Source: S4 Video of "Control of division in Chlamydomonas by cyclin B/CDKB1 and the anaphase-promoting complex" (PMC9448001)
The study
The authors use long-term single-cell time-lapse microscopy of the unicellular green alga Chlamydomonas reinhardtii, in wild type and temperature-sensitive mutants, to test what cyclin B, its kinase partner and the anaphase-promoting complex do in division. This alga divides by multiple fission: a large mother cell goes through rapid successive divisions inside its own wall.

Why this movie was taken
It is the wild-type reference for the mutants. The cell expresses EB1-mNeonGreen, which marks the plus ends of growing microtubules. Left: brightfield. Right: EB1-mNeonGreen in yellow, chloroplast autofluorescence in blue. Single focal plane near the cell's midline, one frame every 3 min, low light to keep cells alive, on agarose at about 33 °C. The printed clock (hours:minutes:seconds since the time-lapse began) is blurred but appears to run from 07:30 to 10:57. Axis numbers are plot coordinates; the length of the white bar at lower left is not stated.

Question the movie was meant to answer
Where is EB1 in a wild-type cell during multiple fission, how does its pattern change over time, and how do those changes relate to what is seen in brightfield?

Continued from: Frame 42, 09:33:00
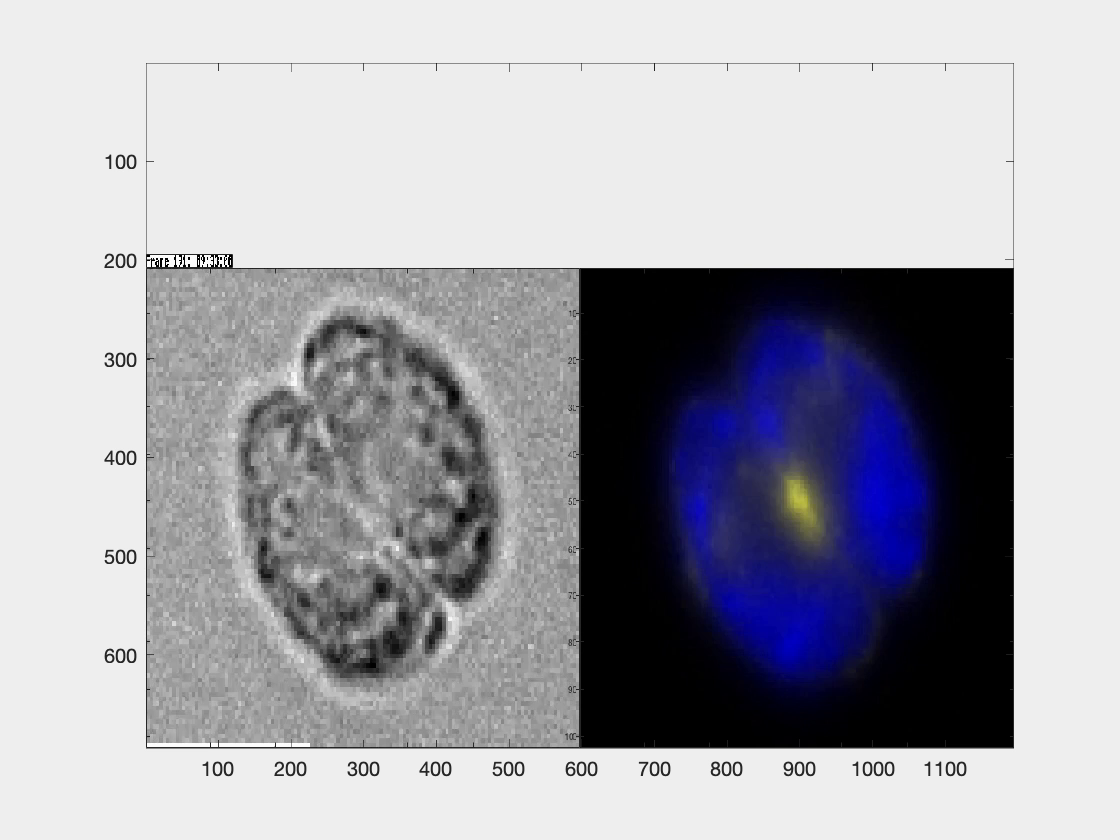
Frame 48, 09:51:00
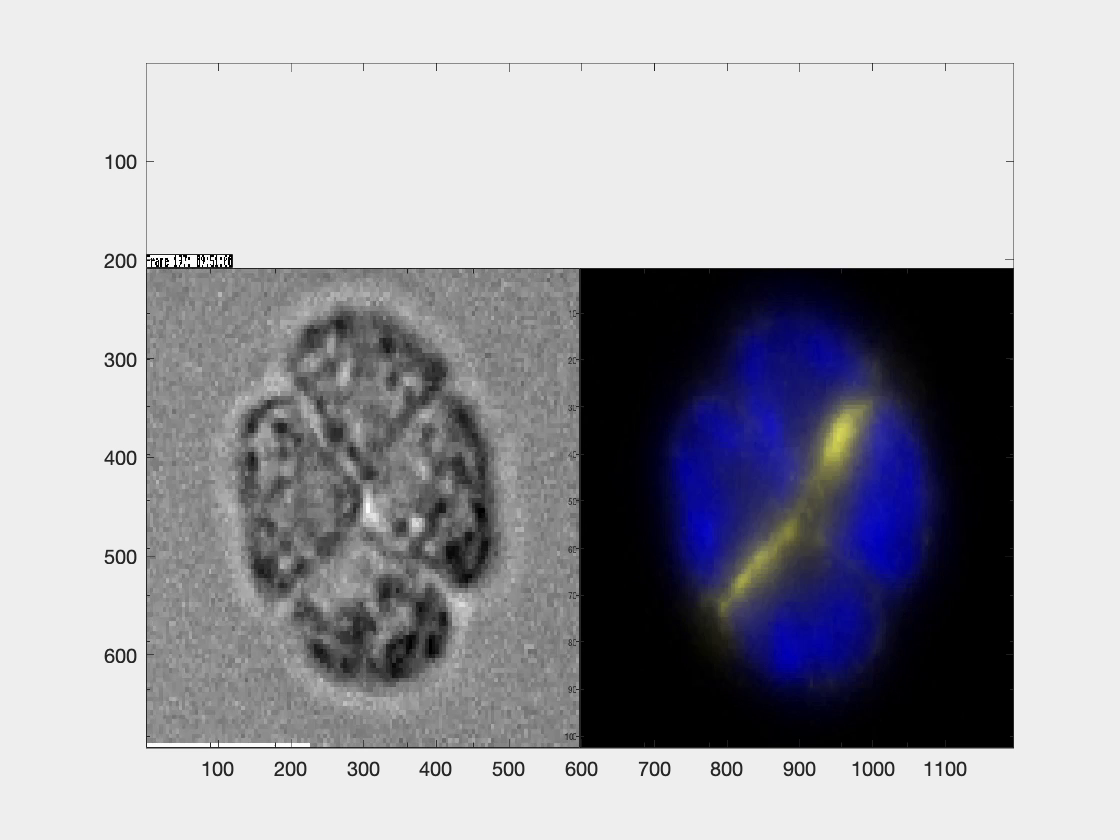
Both daughters have gone through a second, nearly synchronous mitosis and are cleaving, giving four cell outlines inside a whole whose projected area is only about 15% larger than before the first division, far less than regrowth would give. The shared EB1 focus by the first furrow loosened at 09:39, and by 09:42 each daughter held a broad EB1 mass in its clear cytoplasm, probably a spindle. This supports my reading of the focus as two closely apposed polar sites, and comes about 42 min after the first spindle-like mass. In other work the second chloroplast division followed the first by 44 min (PMC13086578).

The masses are elongated along the first furrow, so their spindles probably lie parallel to it. By 09:45 EB1 was shifting into bands across each daughter, one slightly ahead of the other, and by 09:48 both were bright lines at about 60 to 75° to the first plane. Brightfield furrows sharpened along these lines by 09:51, again after EB1 arrived. Plus-end growth is therefore redirected from spindle to new cleavage plane within 3 to 6 min, while the old plane keeps only faint EB1. Complete separation cannot be judged in one plane.

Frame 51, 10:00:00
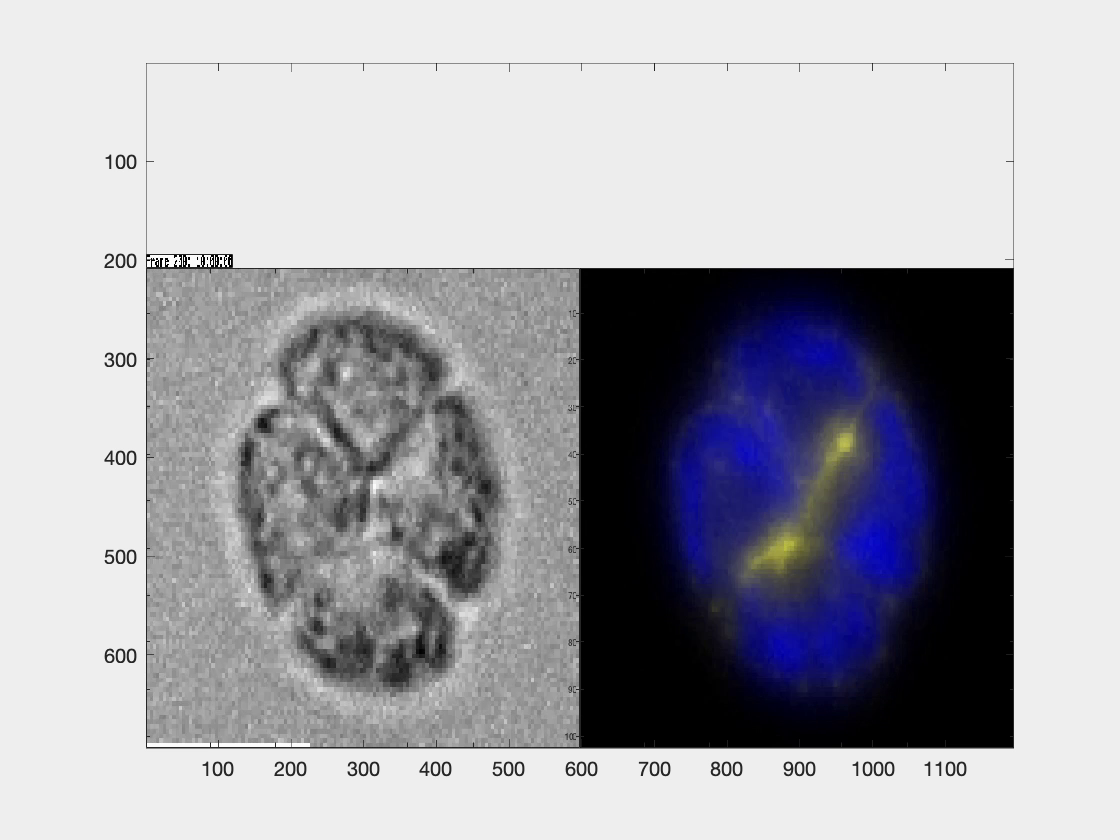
The four daughters appear to be leaving their second cleavage, with microtubule growth withdrawing from the furrows and gathering into polar sites, as after the first division. In one pair, EB1 left the outer stretch of its line between 09:51 and 09:57 and gathered into a thick wedge nearer the mother's centre. In the other, the line thinned first, and only by 10:00 did a compact spot form partway along it, with a fainter streak running inward. The pairs thus remain slightly out of step.

Condensation took about 9 to 12 min after the lines were sharp, against about 15 min in the first round, perhaps because these planes are shorter. Each focus may again be two daughters' basal-body regions lying side by side, though leftover furrow microtubules remain possible.

The boundary beside the compact spot is distinct in brightfield, but the one beneath the wedge has become harder to follow, probably through focus, so completion there is unproven. No new spindle is visible.

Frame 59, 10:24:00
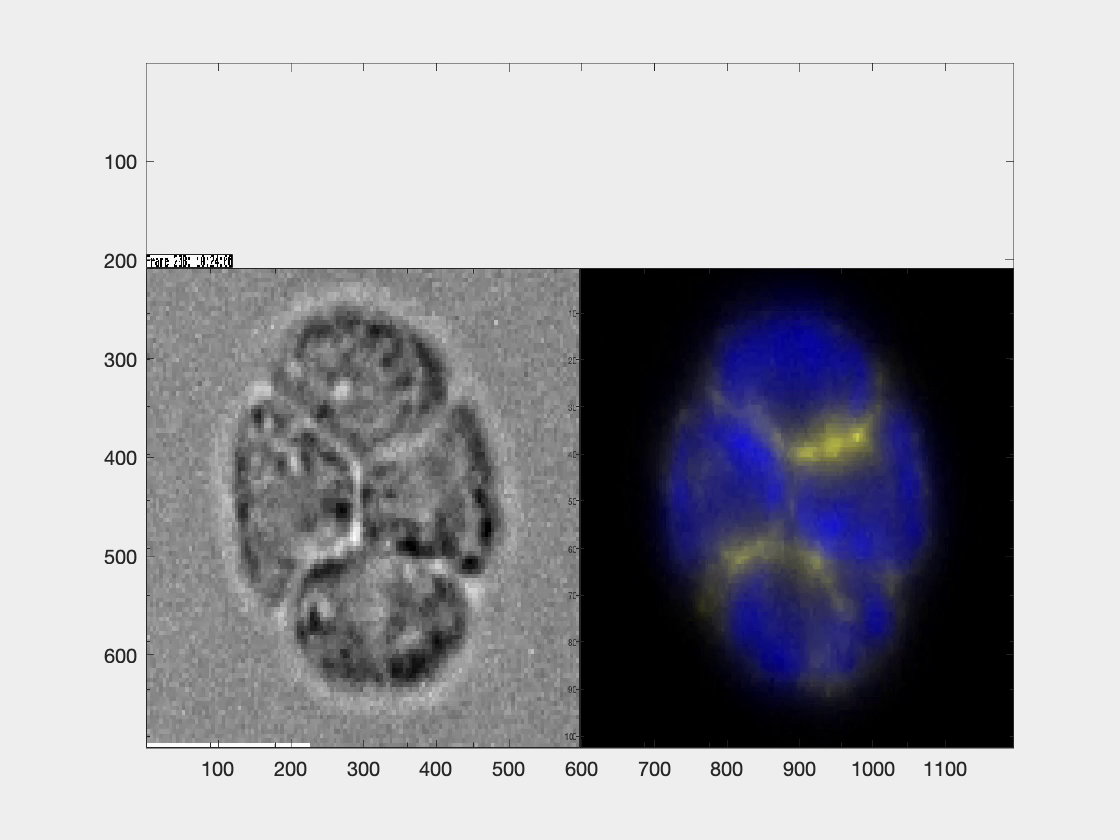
The four daughters now look more like separate cells, and microtubule growth is strongest where sisters face each other. The EB1 streak between the two sites weakens in steps and is only a trace by 10:12 to 10:15. Over the same minutes, the wedge spreads into a dimmer arc along its sister boundary, with a brief extension along the outer side of the end daughter at 10:09, later with several brighter points, and by 10:24 a faint tail runs into that daughter. In the other pair, the spot lengthens into a short band. Condensation into compact foci was therefore brief or incomplete, so I overstated its likeness to the first round. Sister polar arrays spreading under their membranes would fit, as would leftover cleavage microtubules.

In brightfield, the boundary beneath the wedge becomes traceable by about 10:09 to 10:15, and most contacts are then pale lines, suggesting later or clearer separation there. The first cleavage plane is not empty: from about 10:06 a weaker EB1 line follows its anterior stretch and meets the band, as if plus ends also grow along the daughters' other inner surfaces.

The earlier spindle-like masses were about 42 min apart, and a similar interval has now passed without a clear third set. The cell may be finishing at four daughters, or the next round may be slower or out of plane.

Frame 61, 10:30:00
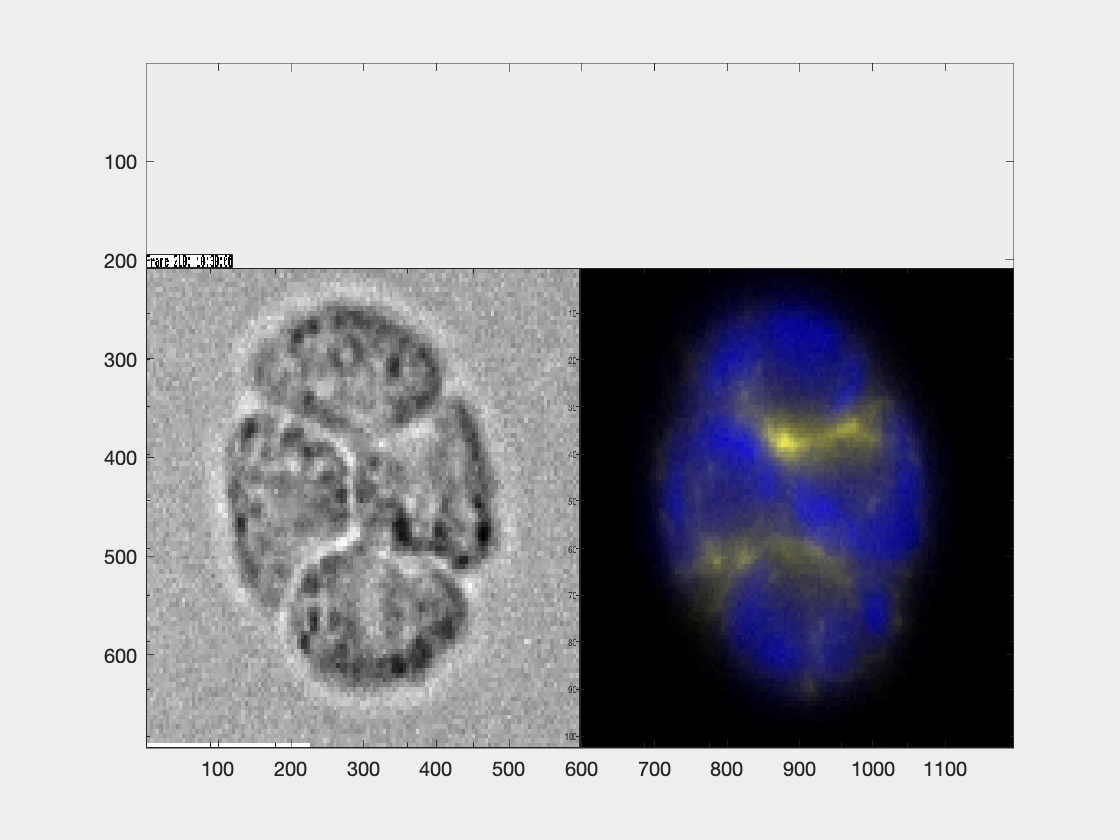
The four daughters have not divided again, but microtubule growth is reorganising at both sister contacts, possibly ahead of a third mitosis. In the pair with the short EB1 band, several near-equal points at 10:24 become two brighter regions by 10:27, and by 10:30 the inner one, toward the mother's centre, has become clearly the stronger while the outer one fades a little; a curved bridge joins them. This recalls the two spots and arc seen just before the first spindle, so separating poles in one daughter are possible. Two sisters' basal-body regions moving apart would look similar. The split is seen in two frames, but the strong imbalance rests on one.

In the other pair, the tail into one daughter is lost and the arc briefly resolves into two streaks, then becomes diffuse and reaches further outward, which fits plus ends spreading under the membranes. The pairs still differ in timing or orientation. Brightfield shows clear cytoplasm beside the brighter band but no new furrow, so stopping at four remains possible.

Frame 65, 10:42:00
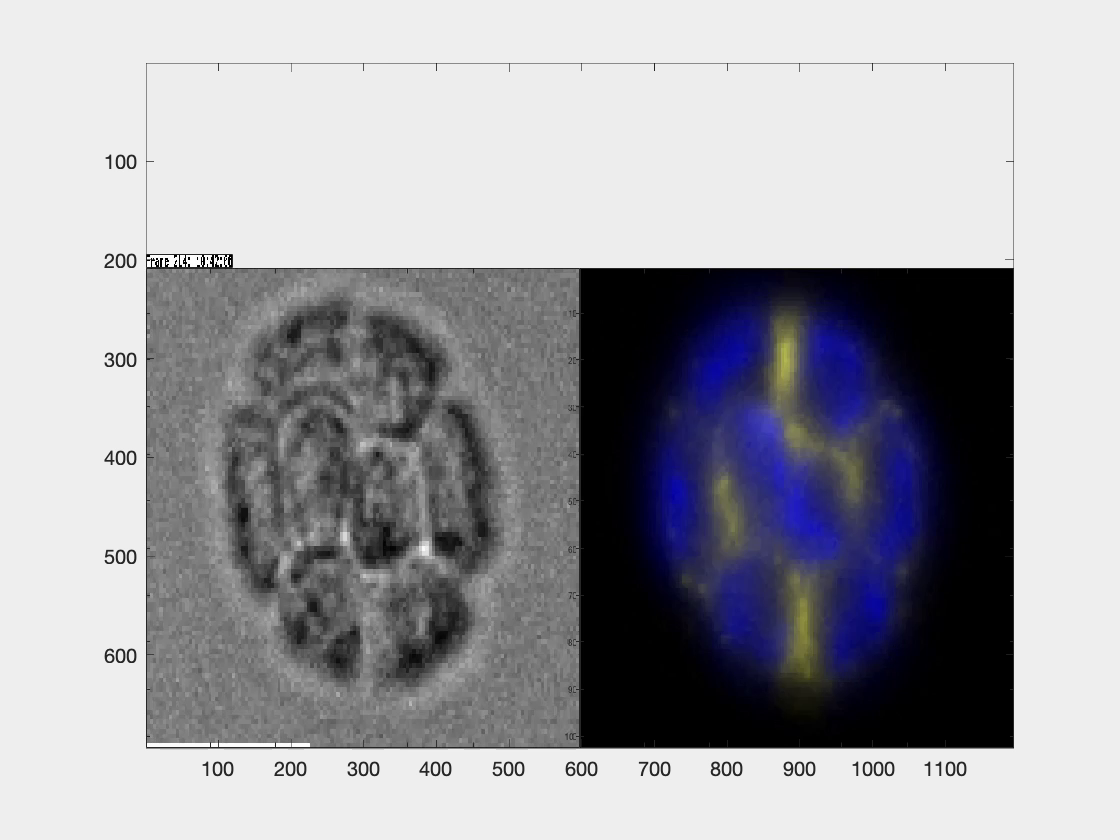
All four daughters have gone through a third, nearly synchronous mitosis and are now cleaving toward eight, so my suggestion that the cell might stop at four was wrong. By 10:33 EB1 had left the sister contacts and filled one compact mass in each daughter, probably a spindle, about 51 min after the second set. Two masses lie near the two bright regions seen at 10:30, so those were more likely the arrays of two sisters than the poles of one spindle.

By 10:36 one end daughter already had an EB1 line while the other masses were elongating into bands; by 10:39 all four had lines. Furrows became clear in brightfield mainly at 10:39 and eight outlines are traceable by 10:42, again following EB1, although separation is unproven in one plane. The lines in the flank daughters are already dimming, so plus-end growth there is probably declining. This near synchrony across separate-looking cells suggests similarly timed cell-cycle control inherited by each daughter, though shared signals are possible.

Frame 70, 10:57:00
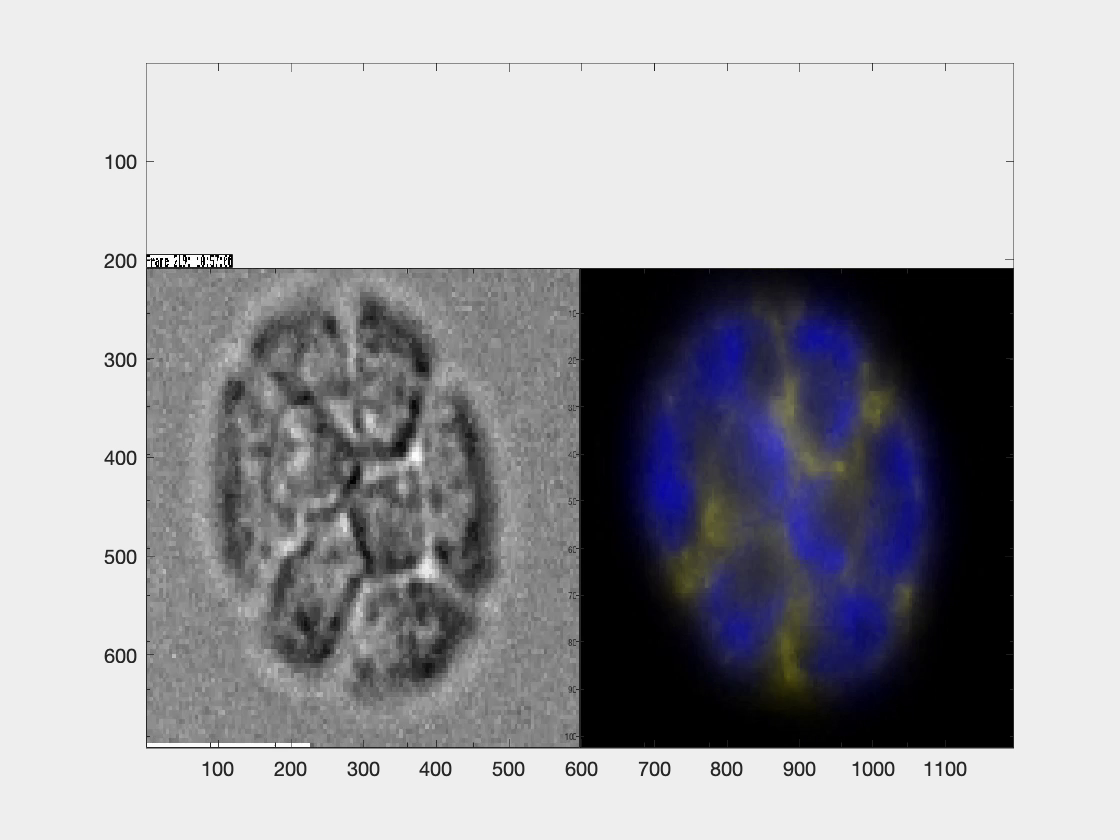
The eight daughters appear to be finishing their third cleavage and settling as separate cells, while EB1 leaves the division planes and spreads to weaker sites around each cell. The lines lose about half or more of their brightness within 9 min: the flank lines are already dim at 10:42, the end lines follow by 10:45, and by 10:51 little structured EB1 remains, although the whole EB1 image is darker in that frame, so focus probably exaggerates the dip. By 10:54 to 10:57 EB1 is again seen along several sister contacts, with patches at cell edges and corners, some near the outer surface. These could be rebuilding basal-body arrays, although leftover cleavage microtubules remain possible. They are weaker and more scattered than the foci after the first division, perhaps because each small cell holds less EB1 or because of focus. Bleaching is a poor explanation, since the summed EB1 signal in this plane is about threefold that at the start.

In brightfield, several daughters shift and pack into polygons with bright gaps at their corners, which supports physical separation. The boundary between the left-flank sisters blurs, so completion there is unproven.

No fourth spindle is visible, but only about 24 min have passed since the third set, against earlier intervals of 42 to 51 min, so eight may not be the final number.

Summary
A large *Chlamydomonas* mother cell divides three times, cutting itself into at least eight daughters. The cluster's projected area grows only about 30%, so there is little regrowth between rounds; flattening or swelling could account for part of it. Until 08:54, EB1 stays mainly in one anterior patch, probably near the basal bodies, inside the chloroplast's opening. That opening is steady until about 08:00 and then widens several-fold as clear cytoplasm fills it. From about 08:24 to 08:33 streaks reach deeper into the cell, and EB1 over the presumed nucleus changes from below the basal cytoplasm's level to about three times above it by 08:48. At 08:57 the patch resolves into two spots joined by an arc, and at 09:00 a broad, bright mass, probably a spindle, fills the anterior cytoplasm. EB1 then moves to a band (09:03) and a line along the new division plane (09:06), as furrows cut in.

Each later round redirects microtubule growth in the same way. Two spindle-like masses appear by 09:42, followed by lines at 09:48; four masses appear by 10:33, followed by lines at 10:39. Between rounds, EB1 gathers beside sister contacts, probably near rebuilding polar arrays. By 10:57 it is weak and scattered among polygonal daughters. Whether division has ended is unknown.

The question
The movie answers the question clearly for the overall pattern and partly for mechanism. EB1 cycles from a polar focus (07:30, 08:42) to a spindle-like mass (09:00, 09:42, 10:33) and then a cleavage-plane line (09:06, 09:48, 10:39), with the move from mass to line taking about 6 min or less. In brightfield, the anterior clear cytoplasm precedes the first spindle-like mass. Furrows appear with or just after the EB1 line, and boundaries continue to sharpen as it fades or condenses (09:33, 10:24). Spindle and nuclear stages are inferred, because neither DNA nor tubulin is labelled. Each spindle-like set is caught in only one frame; in the same study's 10 s movie of a first division this stage lasts about 4 min, after two EB1 spots separate. One plane every 3 min cannot establish complete separation or exact order.

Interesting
1. The first furrow enters near the anterior opening of the chloroplast, where the EB1 patch sat from the first frame and which widened for about an hour before mitosis. The basal-body region may mark the division site in advance. I am moderately confident about position and unsure about cause. Labelling basal bodies and membrane, then ablating or displacing basal bodies, would test this.

2. Separate-looking daughters enter mitosis within about one frame of each other, even in round three, although the interval between spindle-like masses lengthens from about 42 to 51 min. Inherited timing or a shared signal could explain the synchrony. I am confident of the synchrony here, but not of the lengthening from one cell. Many lineages, or local perturbation of one daughter, would distinguish them.

3. The pyrenoid's ring loses its smooth closed outline from about 08:33, two pyrenoid-like bodies flank the first furrow, and no comparable clear ring is evident at 10:57. In other work the Rubisco matrix dissolves around each chloroplast division and re-forms from small condensates (PMC13086578), which would fit. My confidence is low, because focus could hide a ring and the starch sheath need not follow the matrix. Z-stacks with tagged Rubisco would test this.

